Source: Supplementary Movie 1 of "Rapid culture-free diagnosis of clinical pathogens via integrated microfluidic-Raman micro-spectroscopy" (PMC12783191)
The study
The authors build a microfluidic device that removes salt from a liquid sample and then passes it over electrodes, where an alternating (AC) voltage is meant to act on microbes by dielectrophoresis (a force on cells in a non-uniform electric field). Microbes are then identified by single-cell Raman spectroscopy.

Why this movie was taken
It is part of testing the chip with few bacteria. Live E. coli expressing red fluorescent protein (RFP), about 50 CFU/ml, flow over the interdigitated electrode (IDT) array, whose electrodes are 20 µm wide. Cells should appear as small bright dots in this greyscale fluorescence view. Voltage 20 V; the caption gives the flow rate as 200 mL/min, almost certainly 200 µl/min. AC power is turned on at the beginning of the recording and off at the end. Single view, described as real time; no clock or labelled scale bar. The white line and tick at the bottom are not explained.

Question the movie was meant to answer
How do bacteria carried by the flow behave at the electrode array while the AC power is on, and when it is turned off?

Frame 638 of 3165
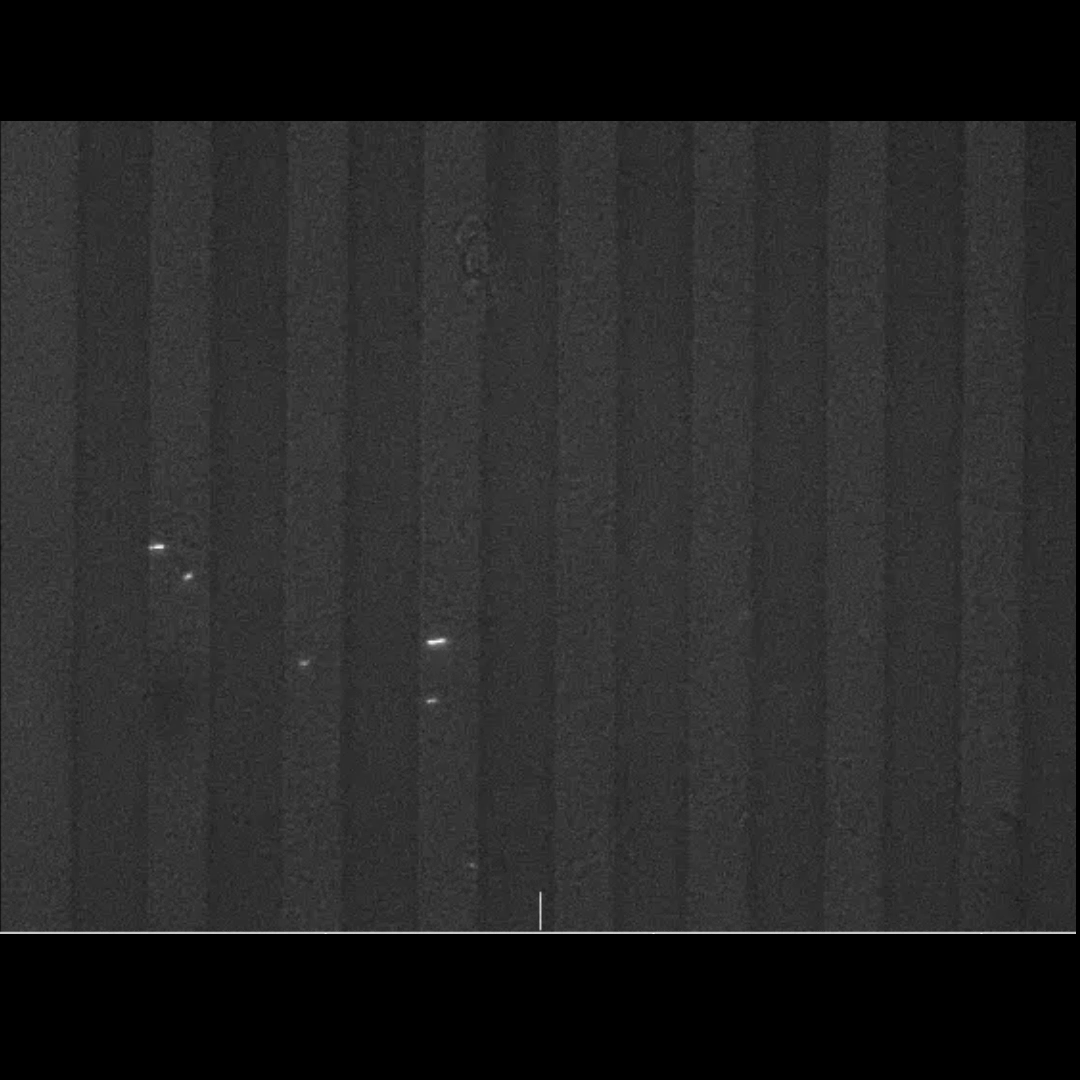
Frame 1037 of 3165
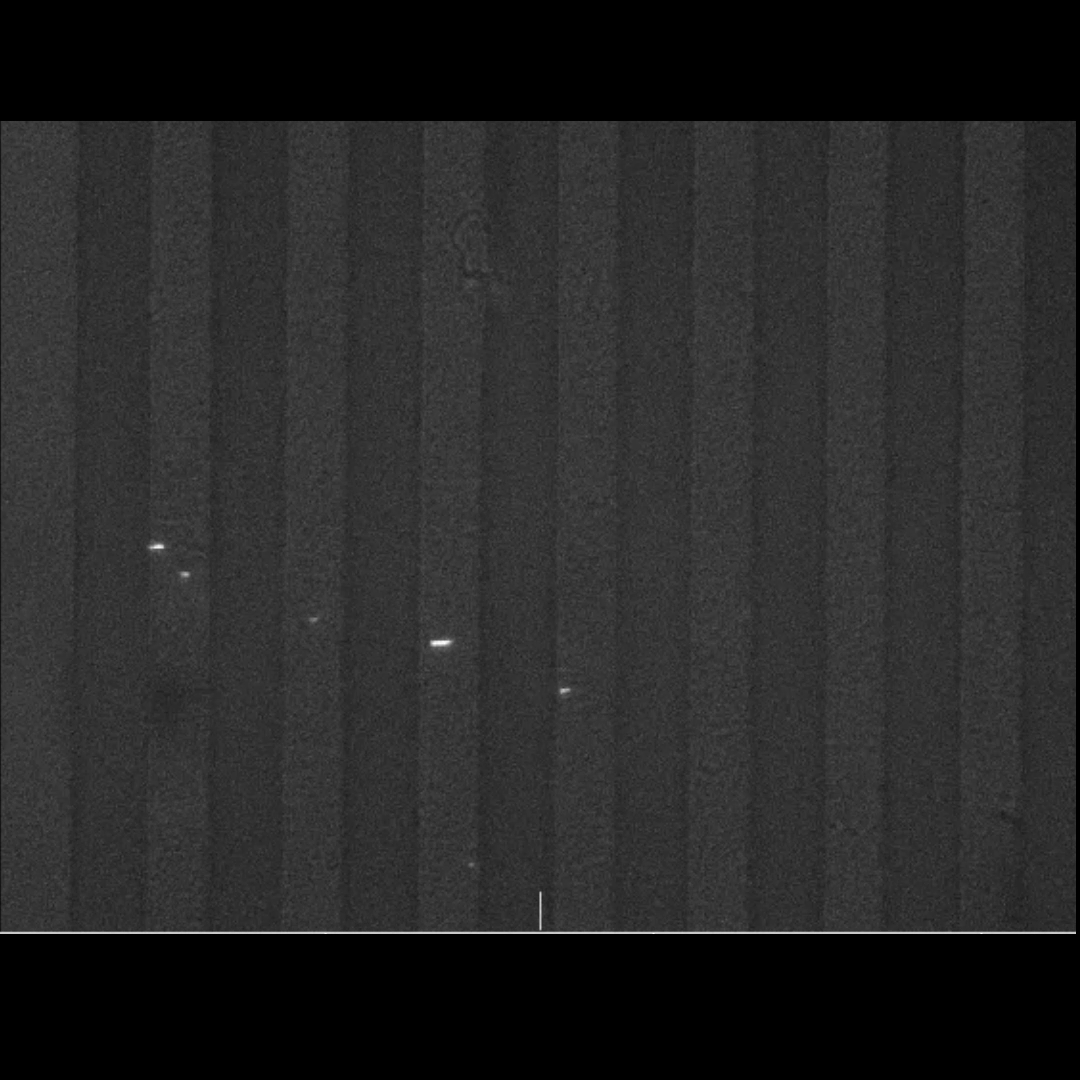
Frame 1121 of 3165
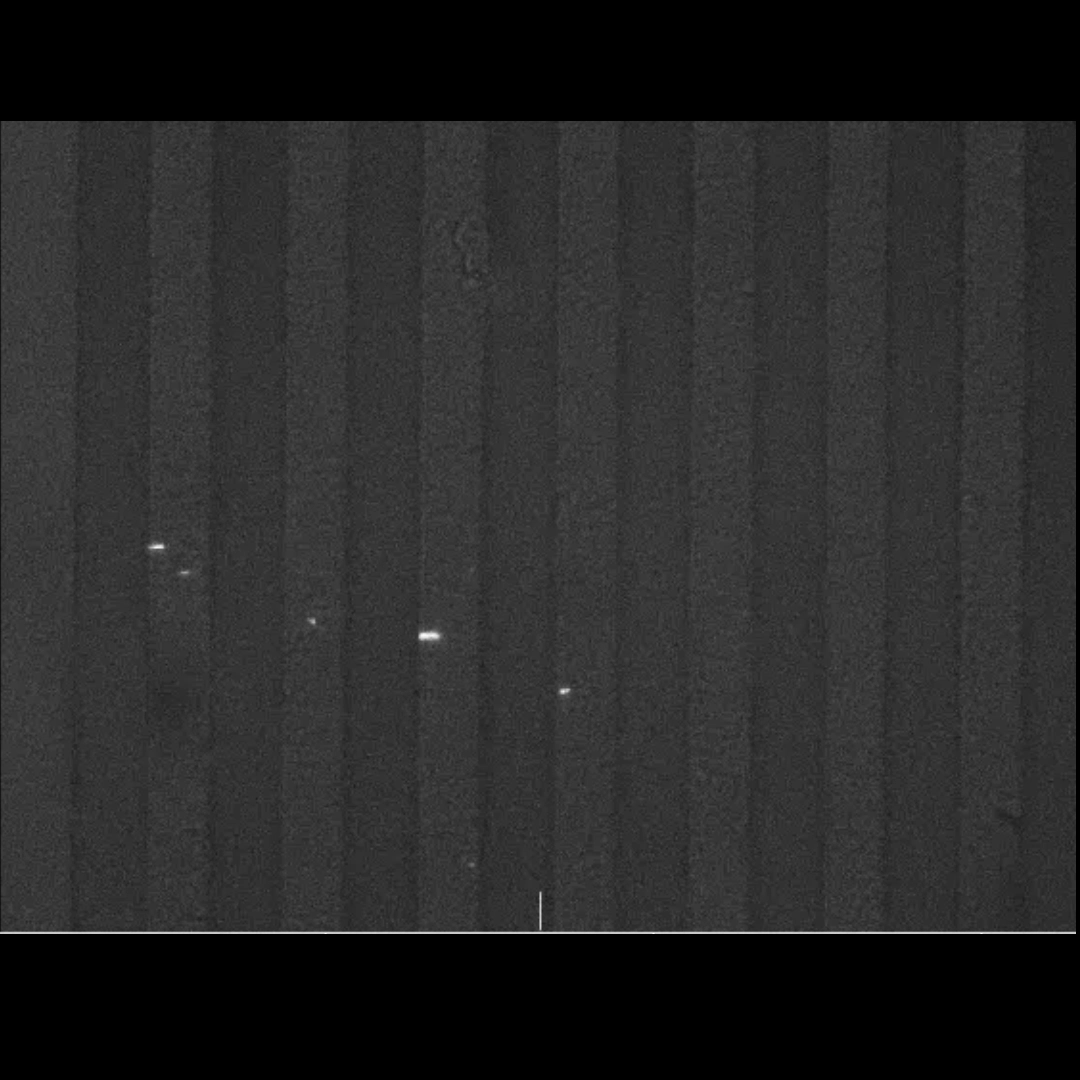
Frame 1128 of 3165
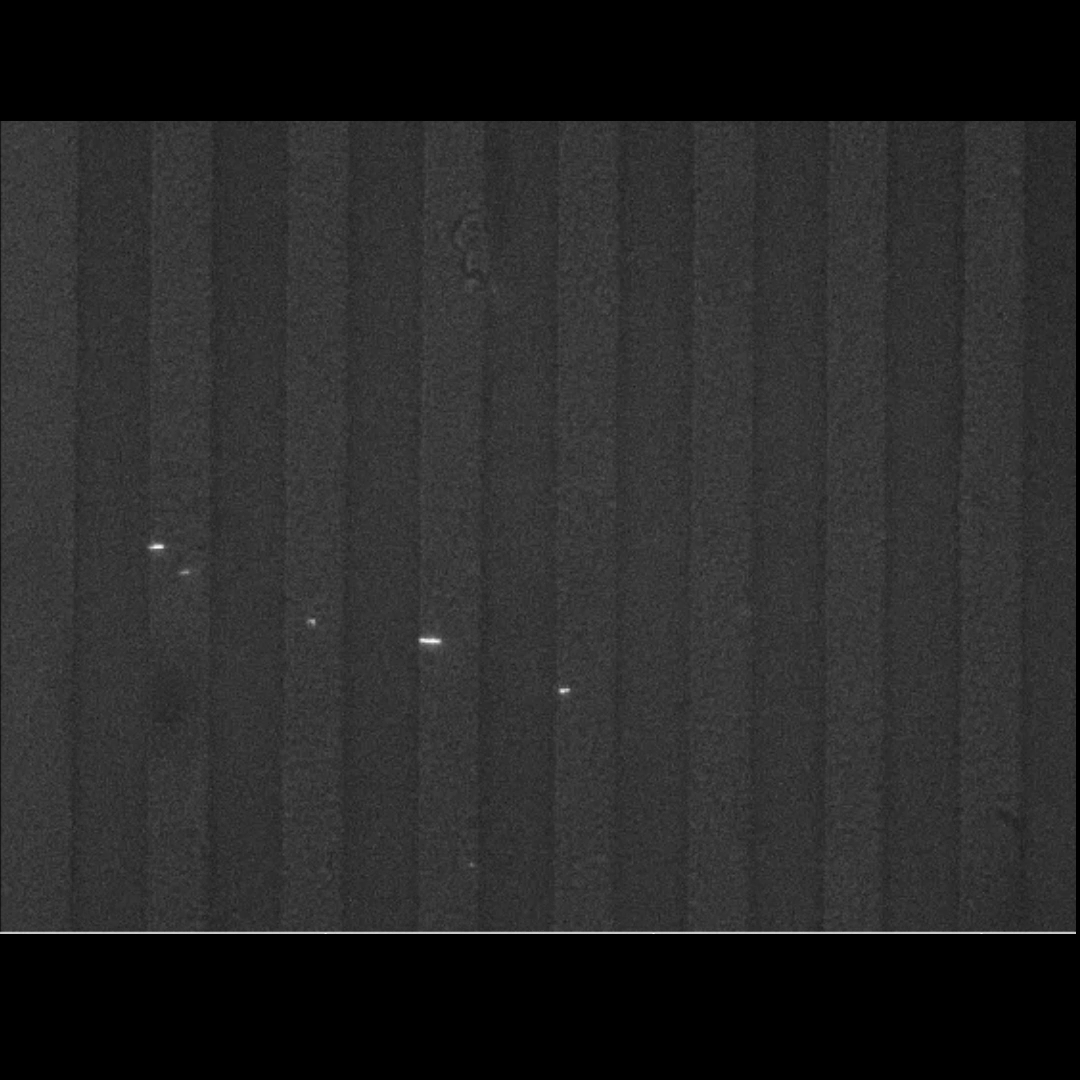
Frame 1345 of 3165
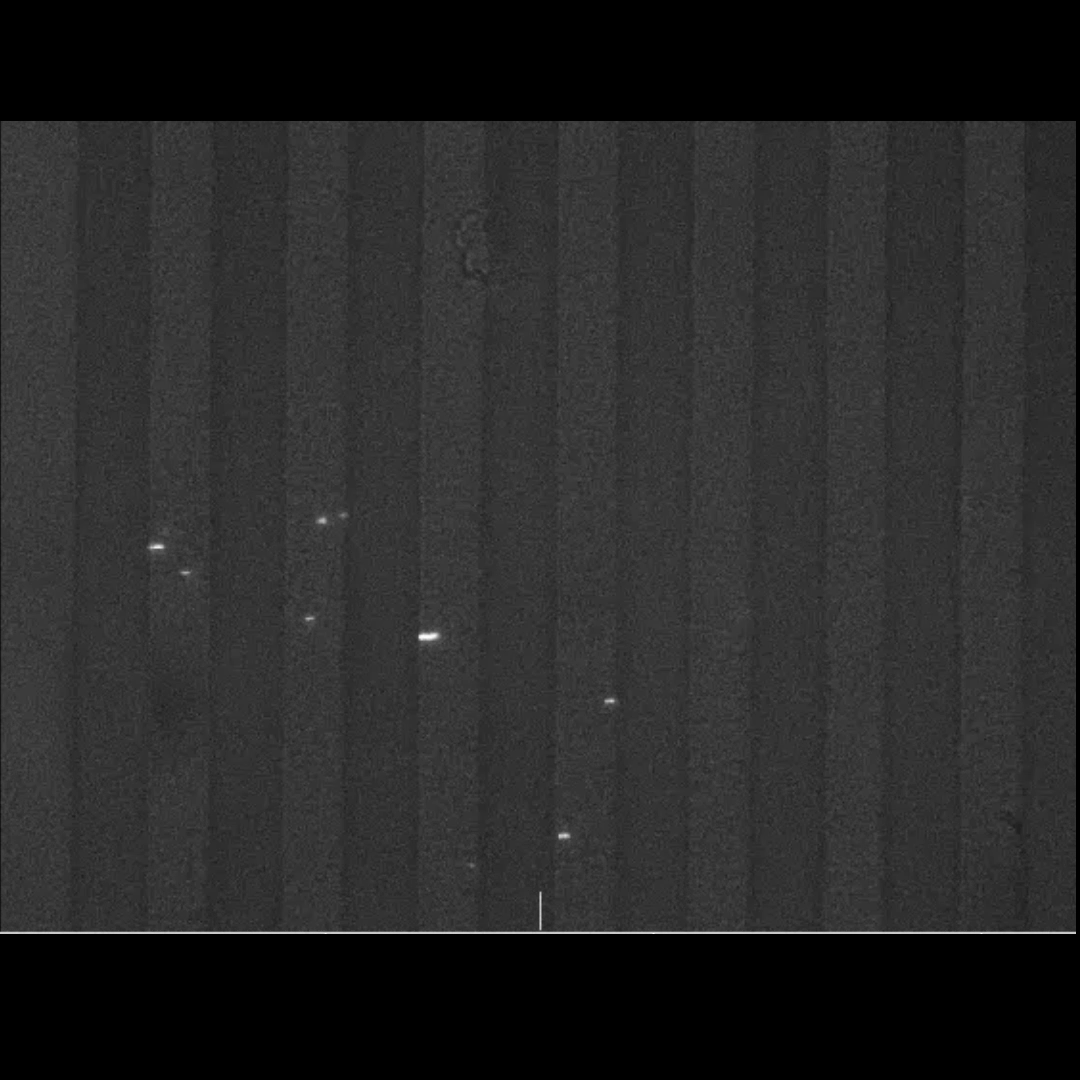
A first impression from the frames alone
Cells rest across the whole lighter stripe and lie crosswise even mid-stripe, which suggests these stripes are the gaps. Frames: held cells rest almost only on lighter stripes, often well inside the edges, and the longest rod lies nearly crosswise even when it is away from an edge (for example frame 1037). Established knowledge: between coplanar electrodes the field runs horizontally across the gap, whereas above an electrode centre it stands nearly vertical, so a polarized rod should lie crosswise in a gap and tend to stand up over metal. Inference: if the lighter stripes are gaps, mid-stripe rest, crosswise alignment and use of both edges follow from a broad high-field trough, with no exception to edge trapping. The notes assumed the lighter stripes were probably electrodes. Flow alignment, or AC electroosmosis collecting cells on electrodes, are rivals.

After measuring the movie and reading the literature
Trapped bacteria probably lie across gaps between electrodes
The lighter stripes that hold the bacteria are probably the insulating gaps between metal electrodes, which fits cells lying crosswise, but why some cells rest in mid-gap is not explained.

Bacteria carried over a striped electrode array are caught on the lighter stripes. The first reader proposed that these are gaps, because cells rest across their width and lie crosswise.

What could not be tested comes first. There is no reflectance image, no measure of cell height, and no rod seen with flow on and power off. Flow runs crosswise like the gap field and may contribute.

The observation holds. In Movie 1, 224 of 292 frame-wise detections lie more than 2 um inside a light stripe, 68 near an edge and none well over a dark stripe. Elongated inner spots are a median 5.7 degrees from crosswise. The longest rod is within 17 degrees in 25 of 25 samples, but its upstream end is about at an edge in 23, so it is not a steady mid-stripe case. Round cocci also look crosswise, and edge spots in Movie 2 look lengthwise (median 71.5 degrees), so small spots say little.

That light stripes are gaps is probable. Long horizontal objects are centred on light stripes in 141 of 148 detections over five other movies, though only 2 of 7 in Movie 8. In Movie 5 several rows run edge to edge across light stripes, as chains along a gap field would. Fig. S5b shows a metal bar dark and open floor light, and S17 shows SU-8 between nickel fingers. Against this, Movie 1 has no landmark, its light stripes are rougher, and two panels of Fig. 4a seem to have the opposite contrast. The polarity in Movie 1 is inferred from matching period and stripe widths.

The reader's mechanism fares worse. My field calculation gives a horizontal field in the gap and a vertical one over the electrode centre, which fits the orientation. But mid-gap is the weakest place across the gap, and the metal rim is stronger than the gap interior. Field strength alone explains neither mid-gap rest nor the lack of cells over dark stripes; hidden cells over opaque metal remain possible, and my streak search could not test it. At 40 V the edge share is 53-91% against 23% at 20 V, but there is one 20 V movie and other conditions differ.

The paper says cells collect at electrode edges. The nearest paper I opened, PMC6187656, already reports particles lined up across gaps and upright over electrodes. What remains is a better reading of the image and an unexplained resting place.

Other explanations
1. Light stripes are metal, AC electroosmosis collects cells on them: about 10%. For: texture, two Fig. 4a panels, and mid-stripe rest, which the field strength in a gap does not explain. Against: S5b and Fig. 4d contrast, edge-to-edge rows on light stripes, crosswise lie where the field over metal would be vertical.
2. Flow alignment: cannot be excluded as a contributor, since flow and gap field are both crosswise. Against it as sole cause: rows end at stripe edges. The power-off control could not be made.
3. Visibility bias (opaque metal hiding cells if imaged from below): untested. The streak search over dark stripes found nothing convincing and had no positive case. In Movie 2 the main peak lies about 1 um on the dark side of the left edge, so cells at the rim are visible.
4. Optical elongation: real for small spots (cocci show it); it does not explain the 7.4 um rod or the rows.

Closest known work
PMC6187656 (opened passages), nearest: particles on interdigitated electrodes under AC form horizontal chains in the gaps and stand vertical above electrodes when flow carries them; also treats ellipsoids aligning with the field. Differs: polystyrene beads, 20 MHz, insulated array.
PMC6175930 (opened passages): E. coli collected on facing edges of coplanar electrodes (25 um gap). Differs: two electrodes, added low-frequency electroosmosis.
PMC7911595 (not opened; title and opening): bacteria lined up on an electrode rail.
What is left as new: only the amount of mid-gap rest of E. coli at 20 V in one movie.

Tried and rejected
First detections: wrong Movie 1 stripe width and stripe-edge residuals, replaced by a check. Checks returned nothing. Streak search over dark stripes: nothing convincing, no positive case, so uninformative. Power-off orientation: residual spots too few or stuck debris. Five literature searches; a check gave nothing relevant.

